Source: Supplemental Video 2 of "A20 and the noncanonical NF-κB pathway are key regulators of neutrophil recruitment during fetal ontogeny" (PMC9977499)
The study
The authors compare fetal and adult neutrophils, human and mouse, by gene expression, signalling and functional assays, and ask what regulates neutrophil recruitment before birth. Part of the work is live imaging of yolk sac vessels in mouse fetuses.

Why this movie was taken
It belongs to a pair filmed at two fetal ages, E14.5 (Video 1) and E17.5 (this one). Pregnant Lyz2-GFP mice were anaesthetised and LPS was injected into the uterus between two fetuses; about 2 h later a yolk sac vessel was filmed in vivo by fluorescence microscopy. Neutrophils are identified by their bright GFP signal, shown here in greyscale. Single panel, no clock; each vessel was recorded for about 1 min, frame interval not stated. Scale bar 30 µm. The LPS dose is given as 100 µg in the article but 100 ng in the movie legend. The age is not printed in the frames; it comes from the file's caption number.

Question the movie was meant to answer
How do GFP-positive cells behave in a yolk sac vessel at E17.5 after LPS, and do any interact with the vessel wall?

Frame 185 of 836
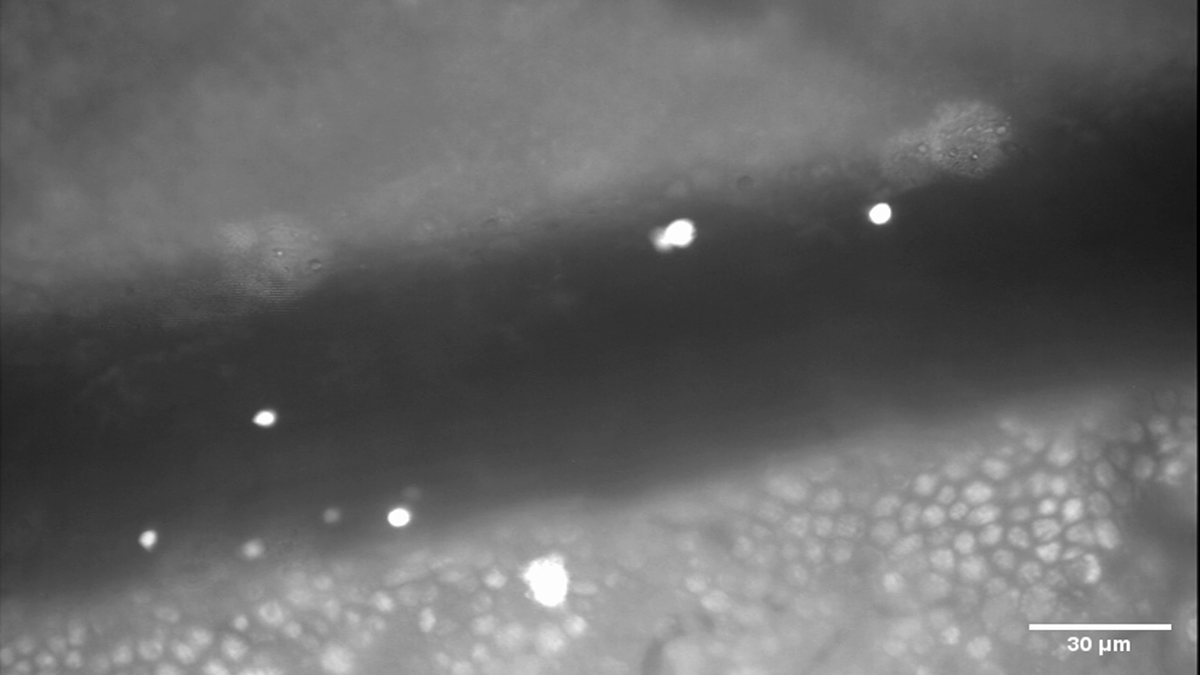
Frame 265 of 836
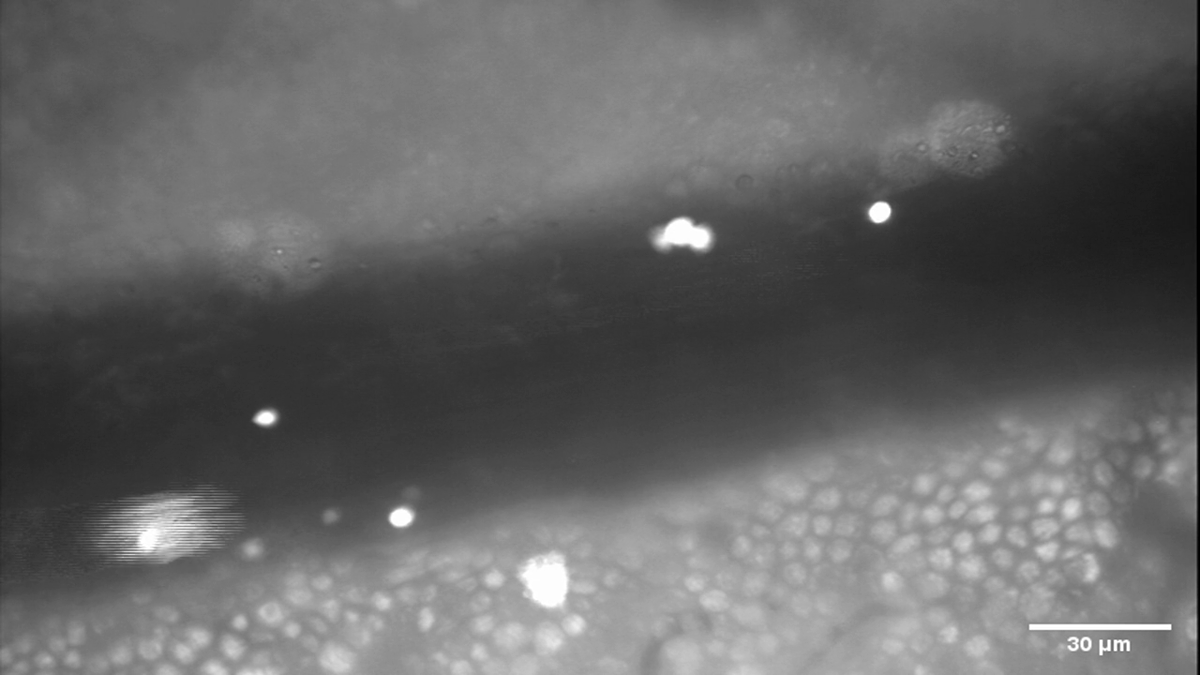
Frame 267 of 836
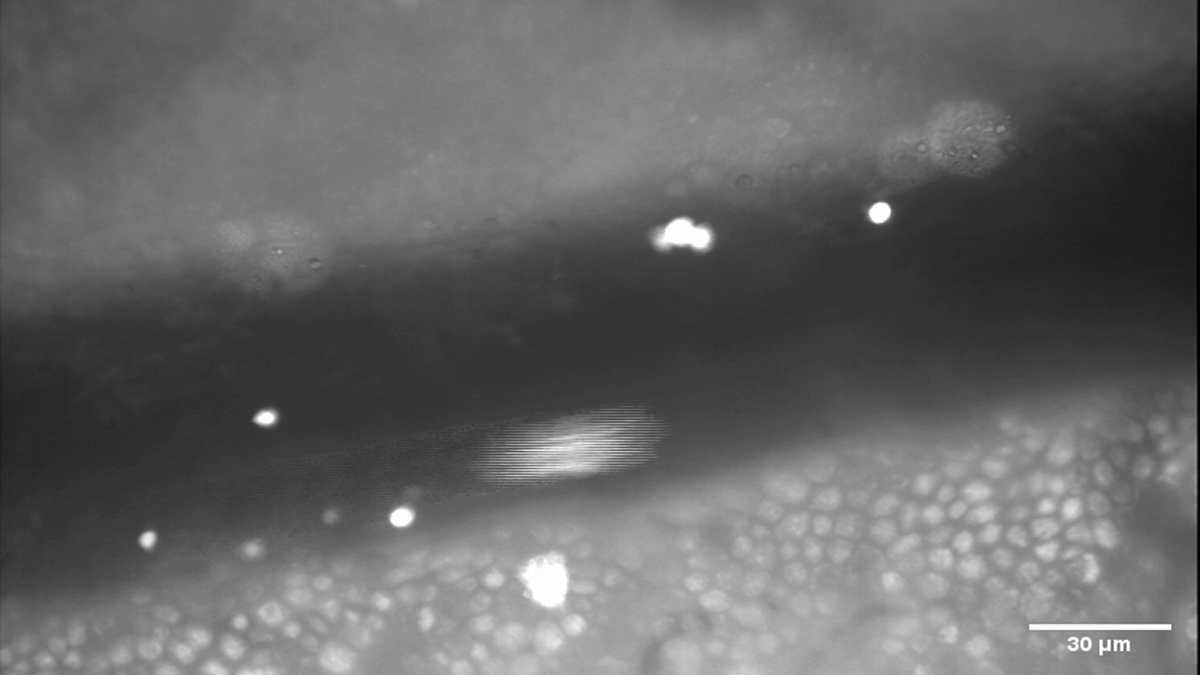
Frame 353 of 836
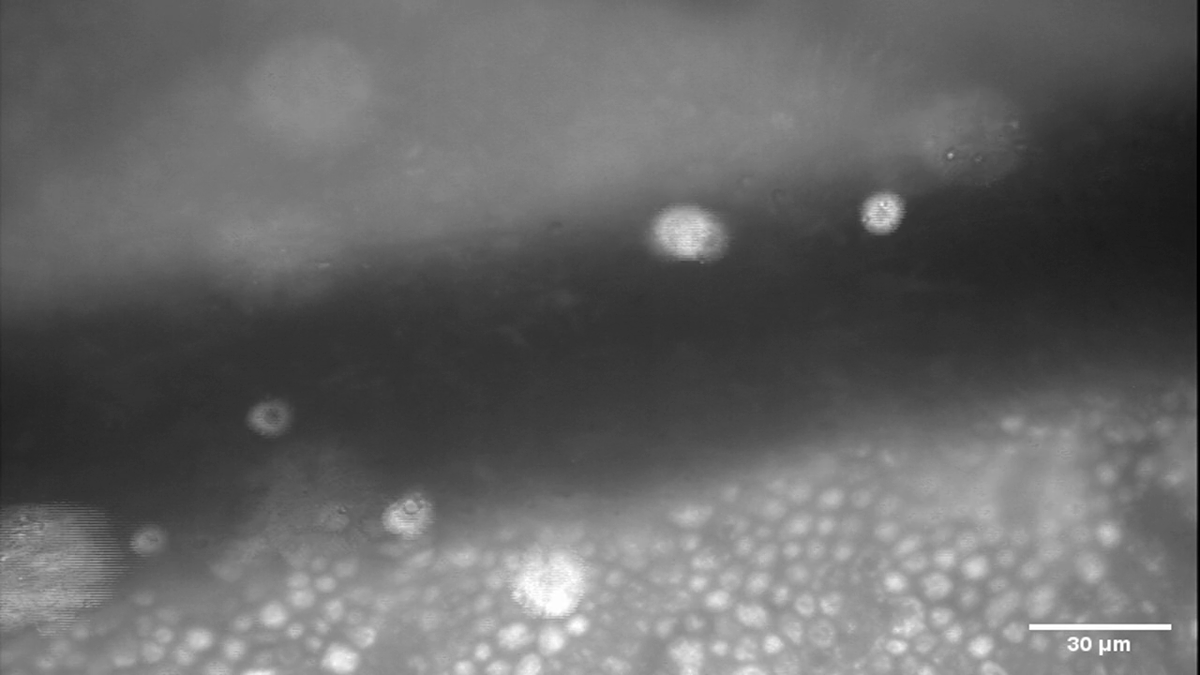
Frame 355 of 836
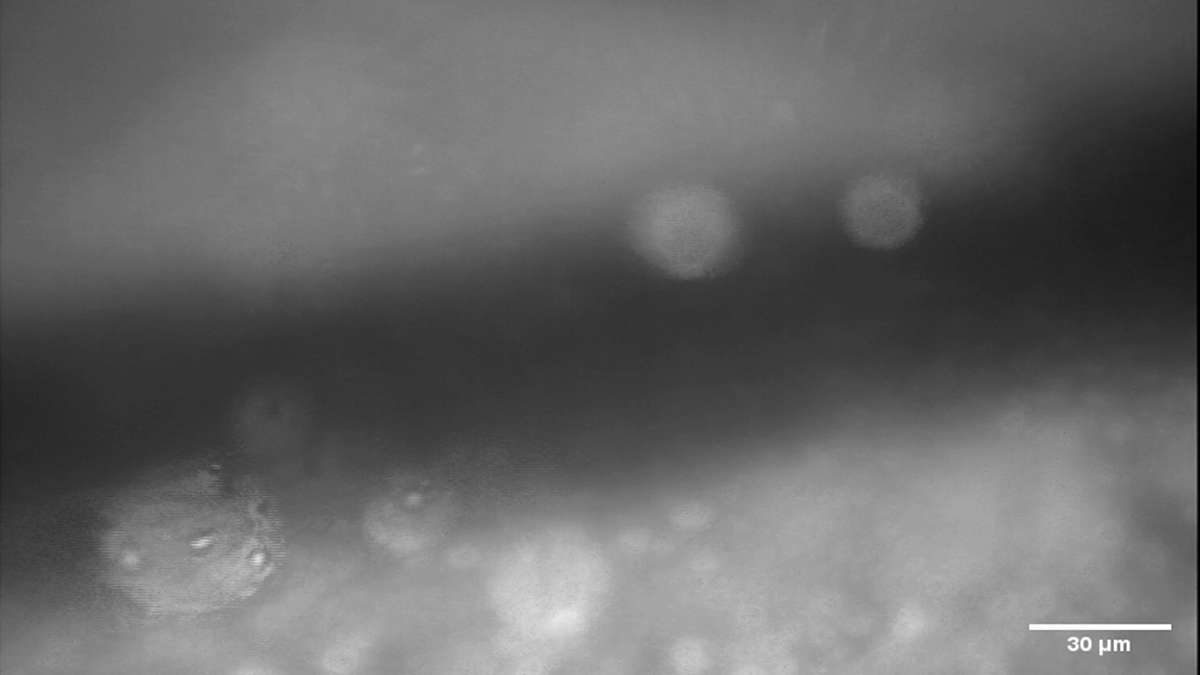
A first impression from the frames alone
A cell noted as stationary creeps downstream before the collision that precedes its release. Seen: between frames 120 and 334, at nearly constant focus, this cell shifts about 1.5-2 µm downstream. The bright tissue cell and the upper-margin neighbour keep their positions. By frame 406 the total shift is about 4 µm, with the faster part while a larger roller passes beside it (373-387). It is displaced again at 429 and gone by 453. This corrects the notes, which said it kept its place. If the recording spans a minute, the creep is roughly 0.1 µm/s, then a few tenths of a µm/s. Known: adult neutrophils crawl on endothelium at roughly this pace using integrins, usually Mac-1. Inference: it was either crawling or peeling under shear as its bonds failed, so the collision may have finished a release already under way. Positions were read from contact sheets, and refocusing from 353 to 387 limits the later part.

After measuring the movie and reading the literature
A stuck fetal neutrophil slides before letting go
In one late-gestation mouse yolk sac vessel, a bright blood cell that had looked stuck began to slide slowly downstream well before another cell knocked it and it left; a second stuck cell also slid before rolling away, but what loosened them was not tested.

Neutrophils that stop on a vessel wall must strengthen their grip or flow takes them away. The first reader noticed that one apparently fixed cell in this E17.5 yolk sac vessel crept before it left. Tracking confirms the movement. Its cause is untested: there was no adhesion blockade, flow was not measured, and other releases in the movie were not tracked.

For about 170 frames the cell did not move relative to its surroundings once sample drift was removed. A roller that ran into it at frames 141-153 shifted it by only 0.13 pixel. From about frame 200 it moved downstream, and by frame 341 it had advanced about 8 pixels, 1.7-1.8 µm at the printed scale, while a tissue cell, the upper-margin neighbour and a lower-left cell stayed nearly still. Both edges advanced. After refocusing it moved faster, roughly 0.5-1 µm/s if the recording lasted a minute, partly while a roller touched it; the total by frame 407 was about 4 µm. At frame 423 another cell hit it; it jumped 4.8 µm, slid on and was gone by 441-443.

A second, mid-lumen cell crept at half the rate and then accelerated into rolling around frames 495-511, with no direct contact seen in the sampled frames. So 2 of 4 tracked cells crept and both left; the other 2 stayed.

The best reading is a gradual loss of weak adhesion under flow, the last collision completing a release in progress. Several measurements limit this. A contact at 293-297, after creep had begun, gave no clear extra step, so creep alone did not make the cell easy to dislodge. Both cells start at about the same time, so a rise in flow may be the trigger. A faint spot near the target also shifts 3 pixels, so some local wall movement is possible, though it would explain less than half the shift. Active crawling can explain the early rate, but the round outline and single direction fit it less well.

In the E14.5 movie arrested cells hold their spacing to within 1-2 pixels, which shows the method reports stillness, but none released, so the link to release is untested there.

The paper reports only counts of adherent cells for these vessels (Figure 3I-J). A guide to the preparation lists crawling as observable, and neutrophils lacking S100A9 crawl faster with the flow and detach more easily. This is an unreported example of a known kind of behaviour, in two cells of one vessel.

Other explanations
(a) Active crawling that ended in detachment, 18%. For: the early rate is in the range commonly given for neutrophil crawling (established knowledge, not checked here). Against: round outline, no visible leading edge, one direction, acceleration into rolling (mid cell). Saturation would hide small shape changes.
(b) Shared mechanical cause alone: rise in flow, or local shift of the luminal wall, 18%. For: near-simultaneous onset in 2 cells; faint spot +3.1 px. Against: upper neighbour, lower-left cell and two other faint spots shift about 1 px or less; the two movers differ twofold in rate; both leave. A flow rise acting on weak bonds merges with the main explanation.
(c) Drift, focus or saturation artefact, 4%. Against: registered to tissue, both edges move, near-constant focus for 140 frames, near-flat controls. It does limit 351-377.
(d) Pushes by rollers: not the cause of the early creep (0.13 and about 0.6 of 8 px, the latter mostly trend), but not excluded for 377-391 and clearly the cause of the jump at 423.

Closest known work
Nearest opened: PMC11658764 (passages): S100a9-/- mouse neutrophils with defective beta2-integrin outside-in signalling crawl faster, further and more along the flow, and detach more under shear; it also cites that failed post-arrest strengthening returns cells to the blood. Same: flow-directed creep with poor shear resistance. Different: knockout cells, mainly flow chambers; population measures.
PMC7858264 (passages): same fetal yolk sac preparation; says rolling, adhesion and crawling can be observed. No release kinetics in the passages.
PMC4928115 (passages): tether breaks give forward microjumps in rolling neutrophils in vitro.
PMC3818079 (abstract only): chemerin15 makes adherent cells detach in vivo.
What is left as new: only the frame-by-frame record of arrest, creep and release of 2 cells in a fetal yolk sac vessel; no printed match found in 8 searches, which is limited to titles and abstracts.

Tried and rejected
Whole-field drift (about 10 px in frames 1-113) removed. Upper-tissue patch dropped as a reference (NCC fell to about 0.3). First tracker locked onto the roller at 373-401; redone. First comb-offset estimator unreliable; the demodulated one gives a loose interval only. Idea that creep is a sum of collision steps rejected for 120-341. Idea that creep made the cell easy to knock weakened: the contact at 293-297 added no clear step. Movie 1 cell A tracker lost after about frame 340; redone by blob detection. Not run: tracking of other releases, flow speed over time. Apparent diameter (about 4.4 µm) is small for a neutrophil, so the scale bar and all µm values may be off.

